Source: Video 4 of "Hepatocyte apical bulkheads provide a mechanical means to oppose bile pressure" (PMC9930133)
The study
Hepatocytes form narrow tubes, bile canaliculi (BC), between their apical surfaces. Apical bulkheads are F-actin-containing extensions of the apical membrane that cross the BC lumen and connect the two facing hepatocytes. The authors use imaging, fluid injection, laser ablation and modelling to test whether bulkheads have a mechanical role.

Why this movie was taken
It is an example of laser ablation of one individual bulkhead. The cells are mouse hepatocytes differentiated in vitro from E13.5 hepatoblasts (C57BL/6JOlaHsd), 5 days after plating; in this culture the BC stay closed. A single channel (grey) shows SiRactin, a live label for F-actin. An 800 nm femtosecond pulsed laser was aimed at the bulkhead, with care to limit damage to the rest of the apical membrane. Single panel, confocal, 4 Hz, played at 5x speed. The printed clock runs from -5 to 9 s; zero is presumably the laser pulse. Scale bar 5 µm. The target is not marked in the first and last frames.

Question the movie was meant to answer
Does ablating a bulkhead affect the shape of the BC around it, and if so how, where and how soon?

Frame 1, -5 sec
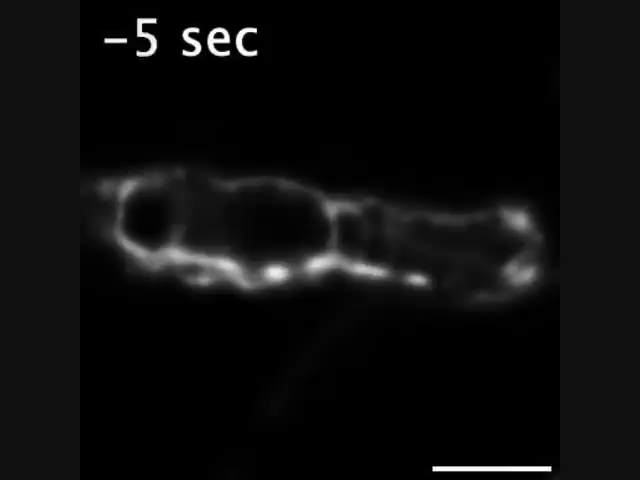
Two neighbouring hepatocytes enclose a bile canaliculus between their apical membranes, and SiRactin shows the F-actin cortex under those membranes as an outline around a weakly labelled lumen. The outline is roughly 18 µm long; the lumen is about 4 µm wide at its broadest and under 3 µm in the narrower half. Hepatocytes normally pump bile salts and other osmolytes into this space and water follows. Because canaliculi stay closed in this culture, the fluid probably holds the lumen under pressure, which the contractile cortex and tight junctions at its edges must resist.

Apical bulkheads cross the lumen from one cell to the other. In earlier work on these cells each is a pair of apical ridges, one per hepatocyte, sealed by tight junctions (PMC8329733). The clearest here is a thin F-actin strand, about 2 µm long, near mid-length, which widens where it joins each wall. A fainter one probably spans the lumen near one end, and a fainter partition lies just over 1 µm from the clear strand in the narrower half. The lumen is narrowest at the clear strand, while the wall between it and the end bulkhead bulges outward, as expected if bulkheads are ties under tension holding the cells together against pressure. Shape alone cannot prove this, since a locally stiffer cortex or narrower contact could also make a waist.

Cutting one bulkhead tests the idea: a loaded tie should let the wall spring outward nearby, whereas a passive strand should leave it unchanged. For now the canaliculus is intact, and the target is not marked.

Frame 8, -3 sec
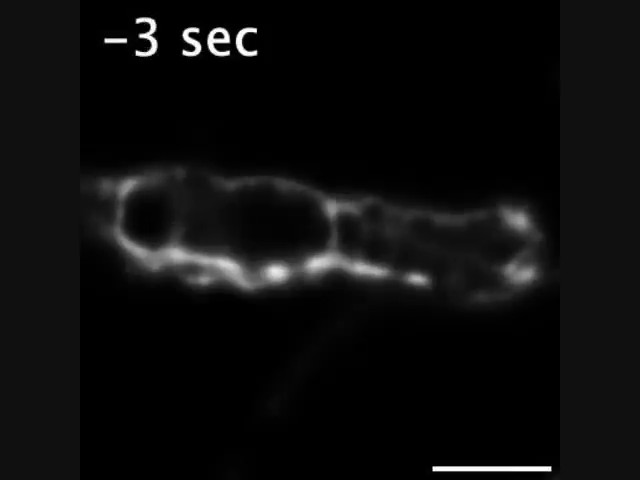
The canaliculus holds its shape over these two seconds. The clear bulkhead still spans the lumen with its F-actin strand unbroken, both walls remain drawn in at its feet, and the wall beside it keeps its outward bulge, with no shift larger than frame-to-frame flicker.

This stillness does not mean the structure is unloaded. Lumen pressure, cortical tension and any pull from the bulkheads may simply be in balance, with actin filaments probably turning over while the overall architecture stays put. It does suggest that secretion or cortical contraction is not changing the lumen measurably on this timescale; in liver, canalicular contractions usually take much longer, often minutes. The interval is therefore a useful, though brief, baseline: a wall movement within a second or so of the pulse would stand out from the canaliculus's own slow activity. Whether the bulkhead carries tension is still untested.

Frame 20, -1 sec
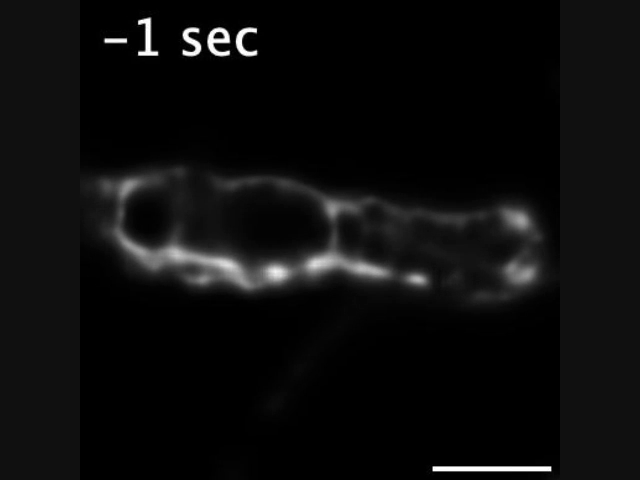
The canaliculus did not visibly change: both bulkheads still span the lumen, the walls stay drawn in at the feet of the clear one, and the cortical F-actin keeps the same bright and dim stretches. At the clear bulkhead the outer edges of the walls have wandered by only about 0.01 µm. With about four seconds of stillness before the pulse, any drift in lumen pressure or cortical tension is too slow or too small to show here, so a rapid wall movement after time zero would be hard to put down to the cells' own activity.

The clear bulkhead's F-actin strand stays narrow between its two flared feet and is nearly straight, with a steady bow of about 0.1 µm away from the bulging compartment, so that it continues the rounded outline of that compartment. A slack or compressed strand this thin might buckle more strongly, so the shape is compatible with a tie held taut by the walls it joins. The slight bow could mean that the membrane carries some sideways load, or simply that the two feet meet at an angle. This is weak evidence for tension, because a short, well-bundled actin strand could hold the same shape without load, and only cutting it can tell these apart.

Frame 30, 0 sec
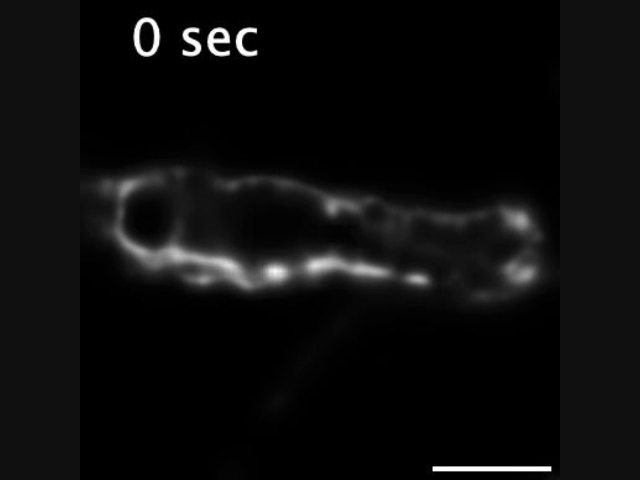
The laser has severed the clear bulkhead near mid-length, so that was the target. Its thin F-actin strand, intact when the clock first reached zero, is gone in the current frame. A blunt stump hangs from one apical membrane, and the opposite foot has lost its pointed tip and flattened into a low ridge, leaving a gap of about 1.2 µm. That is probably more than the laser focus, so the cut ends may have recoiled toward their walls, as a taut strand would; direct destruction or bleaching of SiRactin along the strand could also contribute.

The walls have already moved. In this first frame after the cut, at most a quarter of a second on, the outer edge of each cortex at the old anchors sits outward of where it was, by about 0.1 µm on the stump side and 0.06 µm on the ridge side. The shift is small but several times the jitter of the preceding seconds. Bleaching inside the lumen cannot push a cortex's outer edge outward, so this looks like a quick release of tension that the bulkhead had been carrying. The waist is eased rather than abolished, and the bulge beside it is unchanged.

The cortex stays continuous and the bulkhead near the end is intact, but the faint partition just over 1 µm beyond the cut faded at the same moment. The pulse therefore cut or bleached a little more than one strand, unless that partition was an out-of-plane part of the same bulkhead.

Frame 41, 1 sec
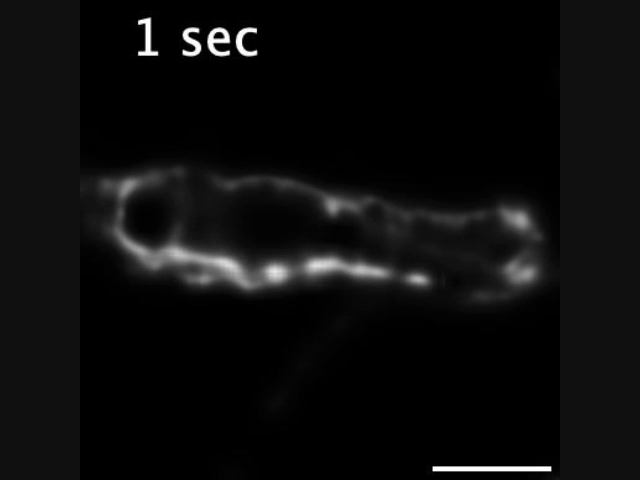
The canaliculus finishes most of a small, local widening. The two walls at the severed bulkhead have moved a little further apart since the first frame after the cut, so their outer edges are now each about 0.1 µm outward of the intact state and the lumen there is wider by about 0.2 µm, close to a tenth of its width. The shift fades within about 1 µm along the wall on either side, and the neighbouring bulge keeps its outline. Most of the movement came at once and the rest slowed over about a second, the course expected when an elastic, viscously damped cortex is freed from a pull.

The bulkhead stays severed and its remnants do not reconnect. The stump keeps its shape and its reach into the lumen, whereas the opposite foot continues to flatten, drawing back about 0.1 µm, so the gap has grown to roughly 1.3 µm. Membrane and cortical tension would tend to smooth a foot once nothing holds its tip, although remaining actin could also be rearranging.

The lumen has not sprung fully open: the old anchors still mark a waist. The bulkhead therefore bore some load, but the cortex, junctions and perhaps other bulkheads stop the release after a short distance. The unchanged bulge gives no sign of a leak or pressure loss.

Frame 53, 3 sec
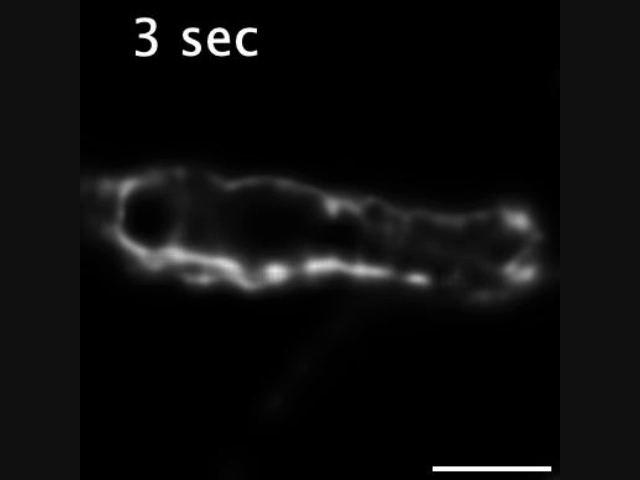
The canaliculus barely changed over these two seconds. The bulkhead remains cut, its stump still projects as far into the lumen, and the walls keep the slightly wider spacing they reached by about 1 s. The opposite ridge has drawn back by only a few hundredths of a micrometre, at the limit of what can be read, so the fast phase is over. A stump that holds its shape probably still contains cross-linked actin anchored in the cortex.

The waist that remains shows that releasing this one tie was not enough to round out the lumen. The remaining bulkheads and tight junctions may have taken up its share, or the cortex may have remodelled into this curved shape over a long time, so that it only partly depends on the tie. Slow viscous widening over a few seconds looks unlikely to add much, though movement outside this optical section would be missed. The preserved neighbouring bulge still gives no sign of lumen collapse.

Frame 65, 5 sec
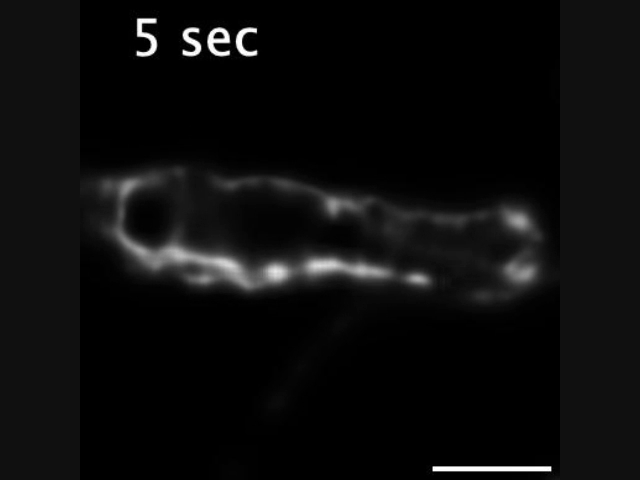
The canaliculus did not measurably change between 3 and 5 s. The cut bulkhead's wedge-shaped stump keeps its length, the opposite foot stays a low ridge, and both walls hold their positions, including the waist at the old anchors and the bulge beside it. Any mechanical response visible in this section was therefore confined to the first second or so, and slow widening over several seconds now looks less likely still.

The hepatocytes also show no repair of the bulkhead: no F-actin strand re-enters the gap, and SiRactin does not build up at the stump or along the nearby cortex. In other cells, actin recruitment to laser wounds usually takes tens of seconds to minutes, so this absence says little about whether a bulkhead can regrow. It does mean the walls are holding their shape without the tie being rebuilt, probably through the stiffness of the existing cortex, the remaining bulkhead and the junctions.

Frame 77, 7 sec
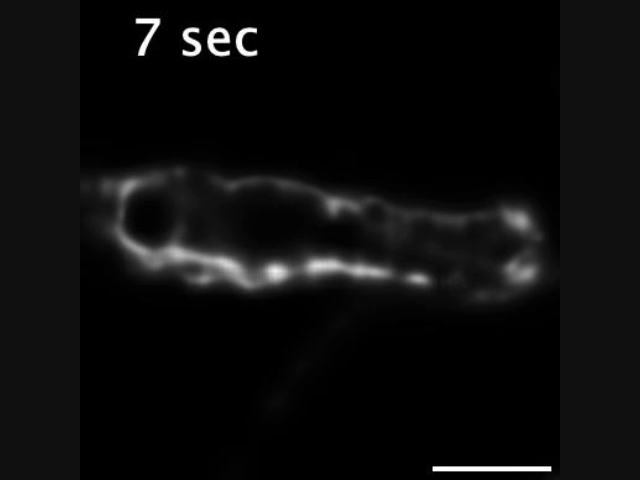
The canaliculus held its new state from 5 to 7 s. The bulkhead's F-actin strand has not regrown, its stump still projects from one apical membrane as a short wedge, and the opposite foot remains a low ridge. The walls at the cut keep their slightly widened spacing, the bulge beside it stays in place, and the faint bulkhead near the end still spans the lumen, so the cells show no sign of progressive failure spreading from the cut or of a large pressure loss.

This plateau suggests that the forces have rebalanced. Lumen pressure is probably now held by the cortex, the junctions and any remaining bulkheads. A fast release of about 0.2 µm followed by seconds of stillness is what a loaded tie in parallel with a stiff cortex would give: the tie carried part of the load, and the cortex stretched or unbent only a little before taking over. A wall dominated by viscous flow would instead have kept creeping outward, and in this section it does not do so measurably.

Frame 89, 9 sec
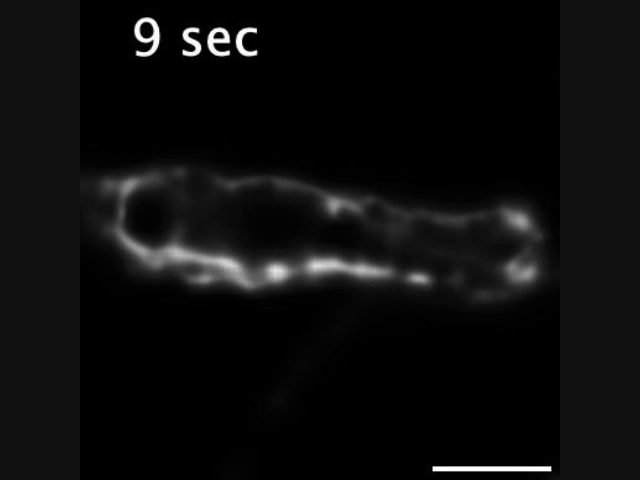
The cut canaliculus stayed at its plateau to the end of the recording. The F-actin stump keeps its wedge shape on one apical membrane, the opposite foot remains a low ridge, and neither cell sends a new strand across the gap, now about 1.4 µm. The bulge beside the cut and the faint bulkhead near the end also persist, so losing one tie did not collapse the lumen or make the next bulkhead fail within 9 s. Away from the cut the lumen may have narrowed by a few hundredths of a micrometre, which could be a slight loss of fluid but is also within reach of focus drift.

The visible response was therefore fast and local: the strand was lost, one foot flattened, and both walls moved apart by about 0.2 µm at the cut, most of it at once and nearly all within about a second, then stillness. That fits a loaded tie whose release was soon stopped by cortical stiffness. Direct laser damage to the feet could look partly similar, but damage alone would not readily shift the outer edge of both cortices outward. Repeats in many canaliculi, with control cuts elsewhere, would be needed to settle the size of the effect. Slower remodelling or regrowth lies beyond this recording.

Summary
Two hepatocytes enclose a bile canaliculus whose actin-lined apical walls are probably balanced against lumen pressure, with bulkheads tying the cells together. From −5 to −1 s the canaliculus was steady. A thin bulkhead, about 2 µm long, joined both walls at inward-pointing feet, so that the actin-rich wall was bent into a peak at the anchor. At 0 s the laser cut the strand.

In the first frame after the cut, at most a quarter of a second on, both walls had already moved outward there, by about 0.16 µm in all; by about 1 s the total was about 0.2 µm. The actin-rich wall's peak flattened, and the opposite wall ran straighter past its remaining stump. This fits a fast release of tension that cortical stiffness soon stopped. From 1 to 9 s the canaliculus held this shape: the stump persisted, no strand regrew, and the neighbouring bulge stayed. The waist was reduced but not abolished, so the cortex, the junctions and perhaps other bulkheads still held the lumen narrow there.

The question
Yes: the canaliculus changed shape, slightly, locally and at once. Both walls sprang outward at the severed bulkhead, each by about 0.1 µm, widening the lumen there by about 0.2 µm, or close to a tenth. The effect faded within about 1 µm along the wall on either side, and the bulge was unchanged. Most of it was present in the first frame after the cut. Afterwards the walls moved at most a few hundredths of a micrometre more.

Outward movement supports a bulkhead under tension, pulling the two cells together against pressure. Two other recordings from the study help. Another bulkhead cut also gave immediate local widening, but that canaliculus then shrank, losing nearly a fifth of its outlined area by 9 s. A cut through the apical wall itself made the whole canaliculus narrow from the first moments, as a pressurised lumen would when opened. Here there was no comparable shrinkage, so the response can be seen with little or no leak. A later paper describes bulkheads as load-bearing, citing this study (PMC10481669). The movie alone remains one cut in one section; the shift is near the resolution limit, and laser damage to the feet could contribute.

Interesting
First, the two feet behaved differently: one cell kept a wedge-shaped stump to 9 s, while the other's peak flattened at the cut and drew back further over the next second or two. In earlier work each cell contributes one ridge to a bulkhead (PMC8329733), so the two sides may differ in actin cross-linking, or the laser may have removed more of one. The asymmetry is clear, its cause uncertain. Cuts at different positions, with each cell's actin labelled differently, would test it.

Second, one cell's cortex holds bright F-actin patches, including at the bulkhead foot, while the facing cortex is dimmer. Patches may mark contractile or reinforced sites. Yet both walls moved outward by similar amounts, which gives no sign that the bright side is much stiffer. The pattern is clear, but tilt of the wall could contribute. Three-dimensional imaging with myosin II labelling, and cortical cuts on each side, would help.

Third, faint F-actin loops lie inside the lumen beyond the cut bulkhead. The nearest faint partition, just over 1 µm away, faded at the moment of the cut, while the loops beside the dimmer wall persisted. It could be an out-of-plane part of the target, a second bulkhead also hit, or bleached; the persistent loops could be other bulkheads or membrane folds that share the load and limit widening. This is a guess; z-stacks with a membrane marker, then sequential cuts, would test it.

